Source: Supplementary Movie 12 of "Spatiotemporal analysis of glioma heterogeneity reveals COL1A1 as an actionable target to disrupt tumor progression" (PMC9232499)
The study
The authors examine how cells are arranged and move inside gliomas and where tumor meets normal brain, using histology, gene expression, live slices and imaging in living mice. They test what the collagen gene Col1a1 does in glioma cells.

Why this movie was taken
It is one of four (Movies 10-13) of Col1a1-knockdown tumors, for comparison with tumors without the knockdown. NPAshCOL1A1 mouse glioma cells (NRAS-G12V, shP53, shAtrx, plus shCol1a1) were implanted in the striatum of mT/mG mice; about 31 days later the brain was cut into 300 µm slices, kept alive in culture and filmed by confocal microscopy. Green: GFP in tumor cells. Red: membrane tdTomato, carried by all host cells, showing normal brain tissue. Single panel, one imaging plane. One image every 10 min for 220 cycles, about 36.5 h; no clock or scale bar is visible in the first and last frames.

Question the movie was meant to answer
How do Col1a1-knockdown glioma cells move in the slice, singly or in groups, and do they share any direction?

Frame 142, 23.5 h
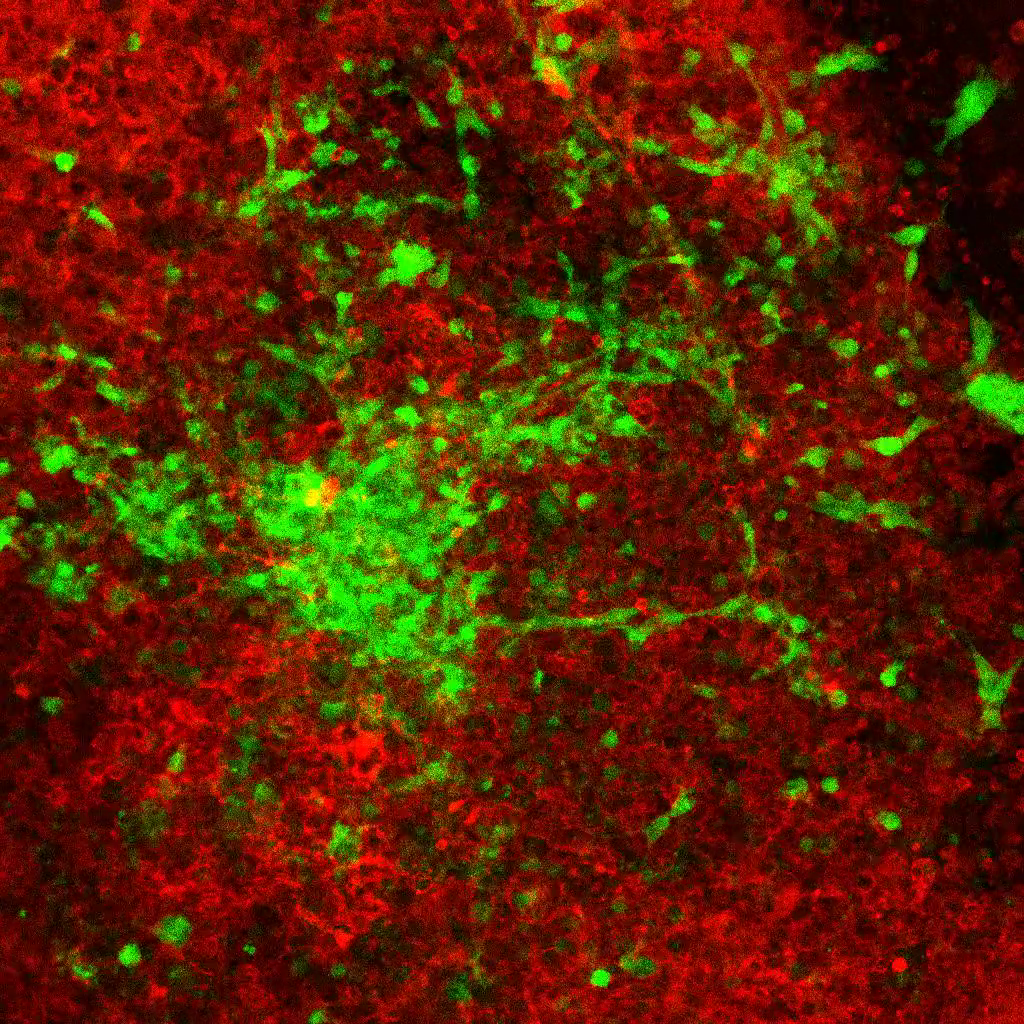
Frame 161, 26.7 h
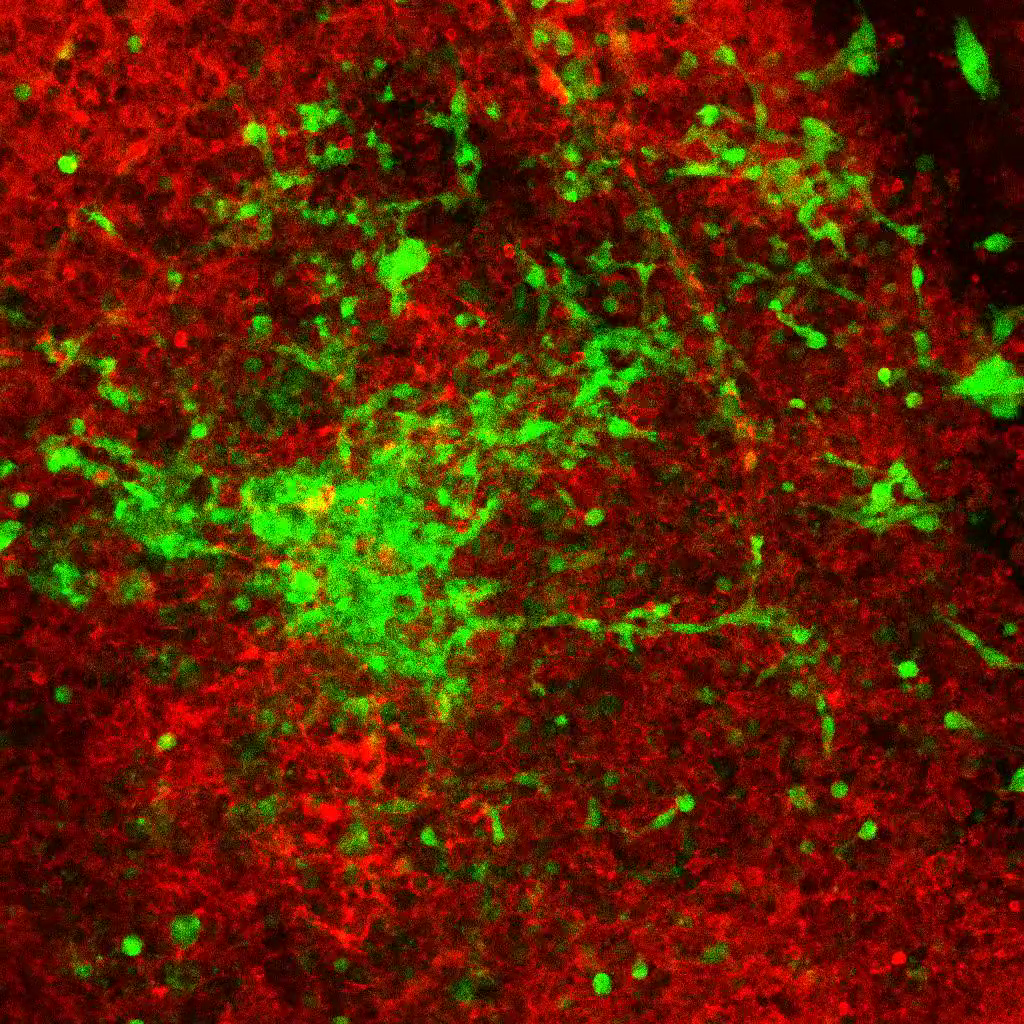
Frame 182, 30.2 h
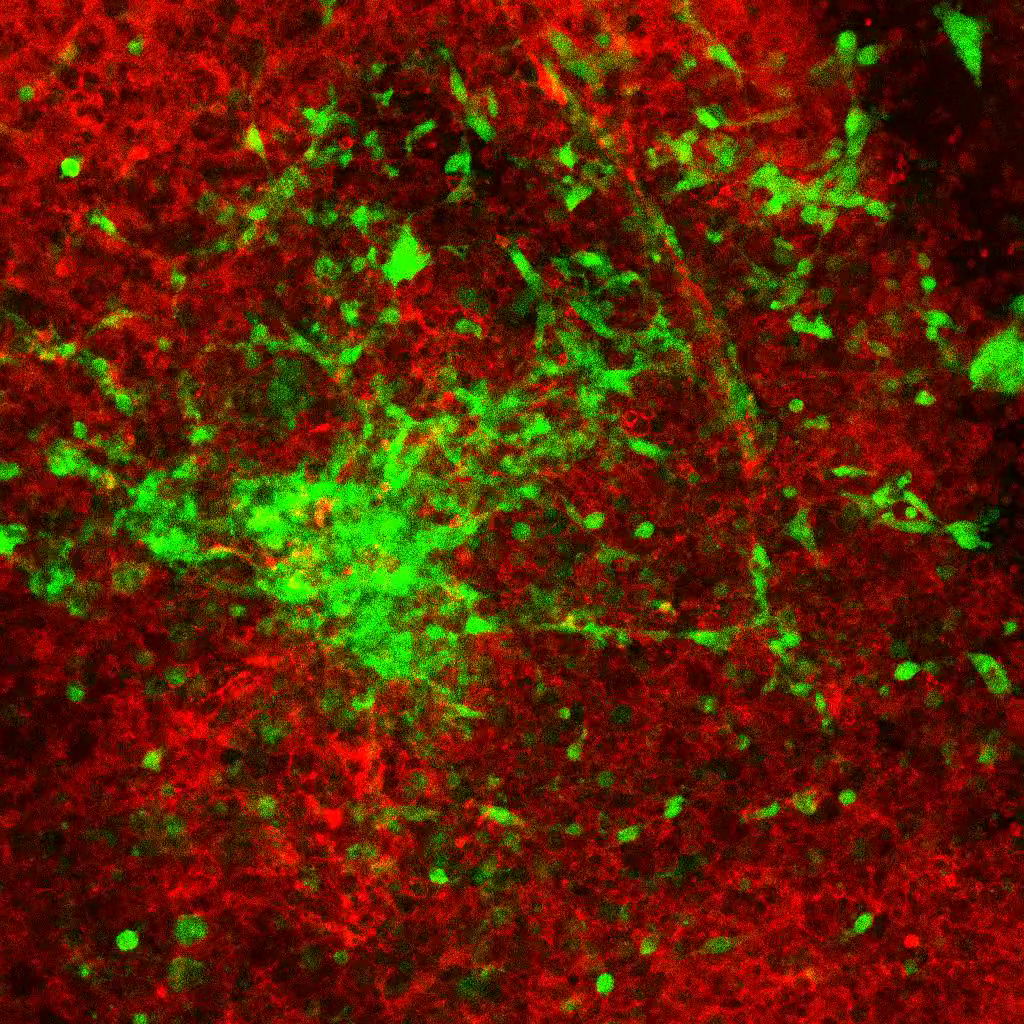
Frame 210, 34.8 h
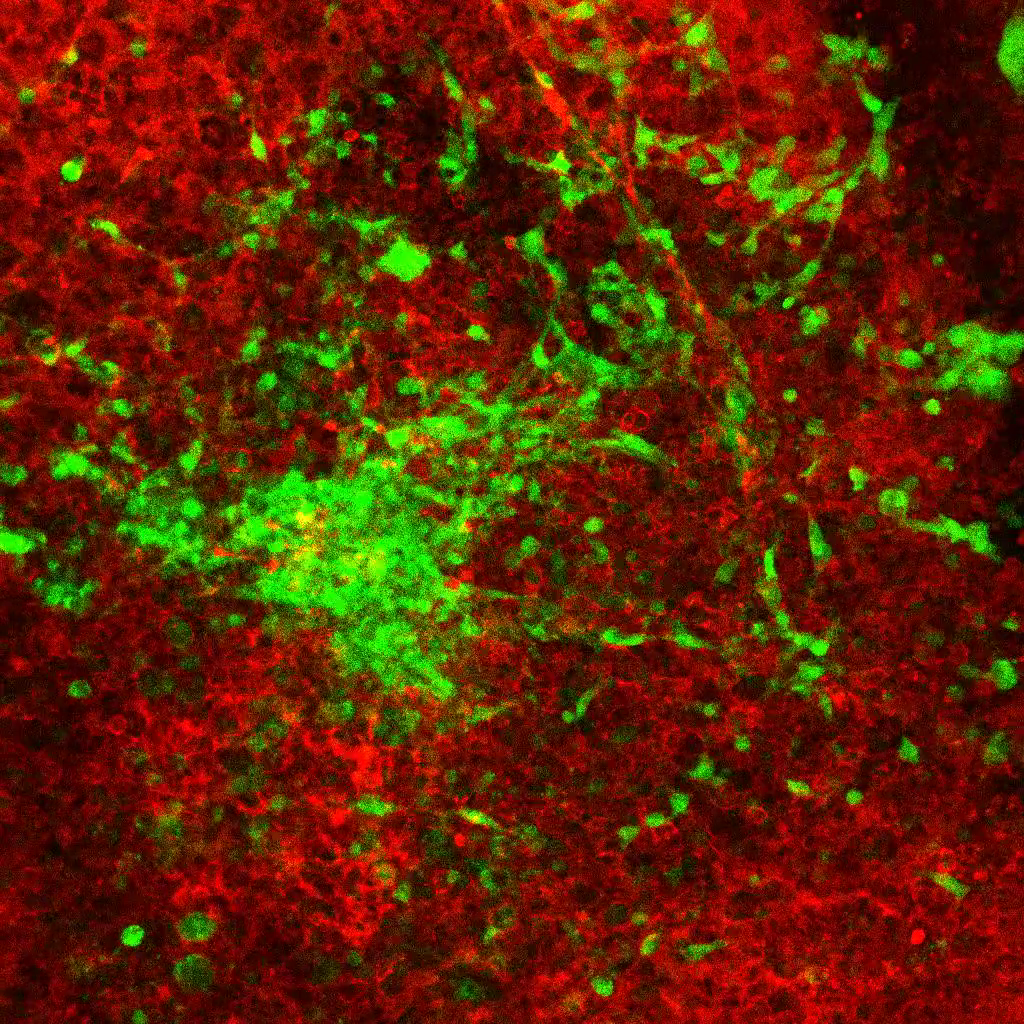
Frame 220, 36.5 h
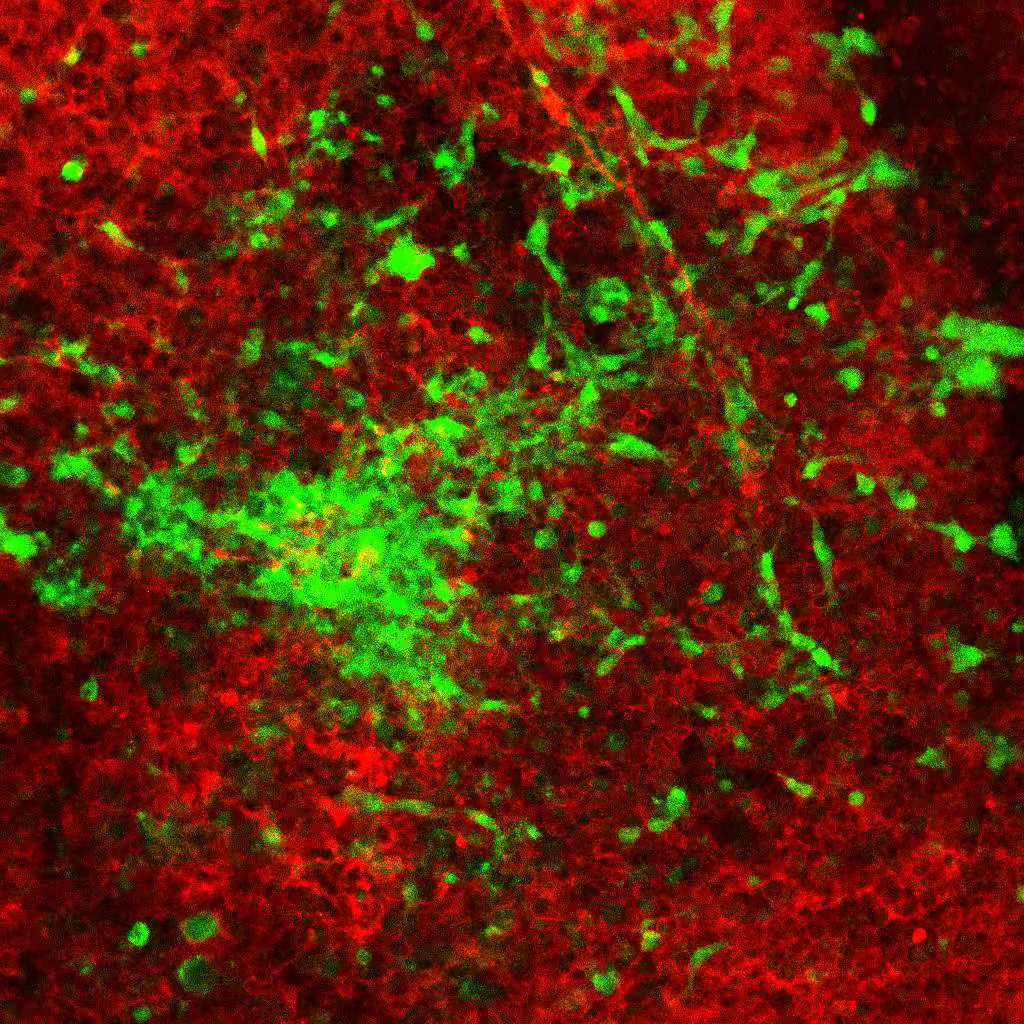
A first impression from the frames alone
Knockdown cells self-organise late into a small fascicle of parallel spindles. Seen: the same cluster is a blurred clump of broad cells at about 9-13 h, a star-shaped mesh at about 19-27 h, and from about 33 h a group of elongated cells lying side by side obliquely to the margin, still elongated at 36.5 h. Notes 10-11 describe its outline, not this internal change from mesh to parallel packing. Inference: local nematic alignment can still arise after Col1a1 knockdown, perhaps through crowding, tension along the arc, residual collagen or host matrix. This is shape alignment only; shared travel is not shown.

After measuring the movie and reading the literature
Brief side-by-side glioma strands, not a new fascicle
In a slice of collagen-depleted mouse glioma, one small clump of tumor cells draws out into about three side-by-side strands in the last 3 hours of filming, but the same spot was about as aligned, in a different direction, half a day earlier, and no organized cell stream is shown.

Four tests that the fascicle claim needs could not be run on these data: 3D tracking of single cells, collagen staining, proof of knockdown in these cells, and a matched control cluster. The measurement that could be run, shape order against the earlier period, came out largely against it. Everything below concerns 1 cluster in 1 movie.

The picture is partly there. Near the upper tissue margin, a branched clump of green tumor cells at about 27-29 h tightens and, from about 33.5 h, draws out into about three narrow bands lying side by side, still present in the last frame. Drift, saturation and repeated frames do not explain it.

What fails is the story that a disordered mesh organizes itself late. I measured how strongly the green edges share an axis, from 0 to 1. In a tight box the value climbs from 0.06 to 0.43. But in that box at about 21-23 h, inside the supposed mesh period, it averaged 0.38 and peaked at 0.45, along an axis about 75-80 degrees away. The end exceeds that episode in mean in 2 of 4 boxes, by 0.04-0.05, and in maximum in 1 of 4. The cluster is better described as aligning, losing order and aligning again in another direction.

The final order is modest. Simulated parallel rods score 0.74-0.84 and random rods 0.09-0.50 (larger box). Across the movie, 24 of 137 overlapping windows reach the same level and 17 of 137 rise by 0.30 or more.

Some results go against me. The rise is steady over about 8 h and still present at the end. Optical flow shows brief along-axis motion as the bands appear (frames 199-209: 51% of pixels down the axis, 20% up), after net motion the other way; by frames 209-218 it is mixed (35% and 28%). I infer ordinary stretching and rearrangement of a few cells; the cause is untested.

Replication is not shown: 0 of 3 other knockdown movies were tested for this transition, and those three overlap as tiles of one slice.

By eye this file is the field of Fig. S33, labelled Movie 13 and classed swarm; Fig. S32, labelled Movie 12 and marked stream, shows the Movie 11 field. Nothing opened isolates this cluster. The nearest known result is disorder-to-alignment over hours in control cells in culture (PMC11095212); a model gets alignment from shape and avoidance (PMC7244185). What is left as new is one transient patch in a knockdown slice.

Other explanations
1. True self-organization of a small fascicle despite knockdown: about 10%. For: steady late rise, side-by-side bands, brief along-axis motion at frames 199-209. Against: order not clearly above the earlier episode, S well below the parallel-rod guide, few bands, flow mixed at the end. n = 1.
2. Guidance by host tissue or a vessel: about 7% as sole cause. For: the paper reports residual collagen and residual oncostream areas near vessels in knockdown tumors. Against: no linear red structure seen along the bands; the obvious red tract lies to the left and runs in another direction. Collagen itself was not imaged.
3. Imaging effect (focus or plane change): about 8% as sole cause. Drift and saturation are small; a change of depth cannot be tested in one plane.
4. Cells that escaped knockdown: a possible contributor to rival 1; cannot be tested, as no collagen or knockdown marker was imaged.

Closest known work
Nearest: PMC11095212 (opened, passages): control NPA cells in culture pass from disordered swarm to aligned stream over 24 h; collagenase disrupts pre-formed streams and integrin blockade inhibits their formation. Same: disorder to alignment over hours. Differs: control cells, culture, many cells, motion measured. What is left as new here is only one transient, re-oriented patch of about three strands in a Col1a1-knockdown slice.
PMC9232499 (opened): same movie; reports whole-field swarm motion after knockdown and residual streams by vessels; does not describe this cluster.
PMC7244185 (opened, passages): model in which elongated shape and cell avoidance alone give flocks and streams, with no collagen term in the passages read; simulation only.
PMC12247727 (abstract only): nematic order and defects in gliomas in 3D; no knockdown in the abstract opening read.

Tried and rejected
Four boxes and two brightness thresholds: the rise from the frame 163-176 minimum holds in all, but the end exceeds the 21-23 h episode in mean in only 2 of 4 boxes and in maximum in 1 of 4. Band counting did not separate frame 176 from frame 220. Optical flow found brief along-axis motion that reversed, and none that lasted. Single-cell tracking was not attempted because bodies merge in the clump. Comparing S between movies was rejected as a test because sparse spindles inflate it. Literature searches found no paper describing transient alignment in Col1a1-knockdown glioma, within their limit of titles and abstracts.

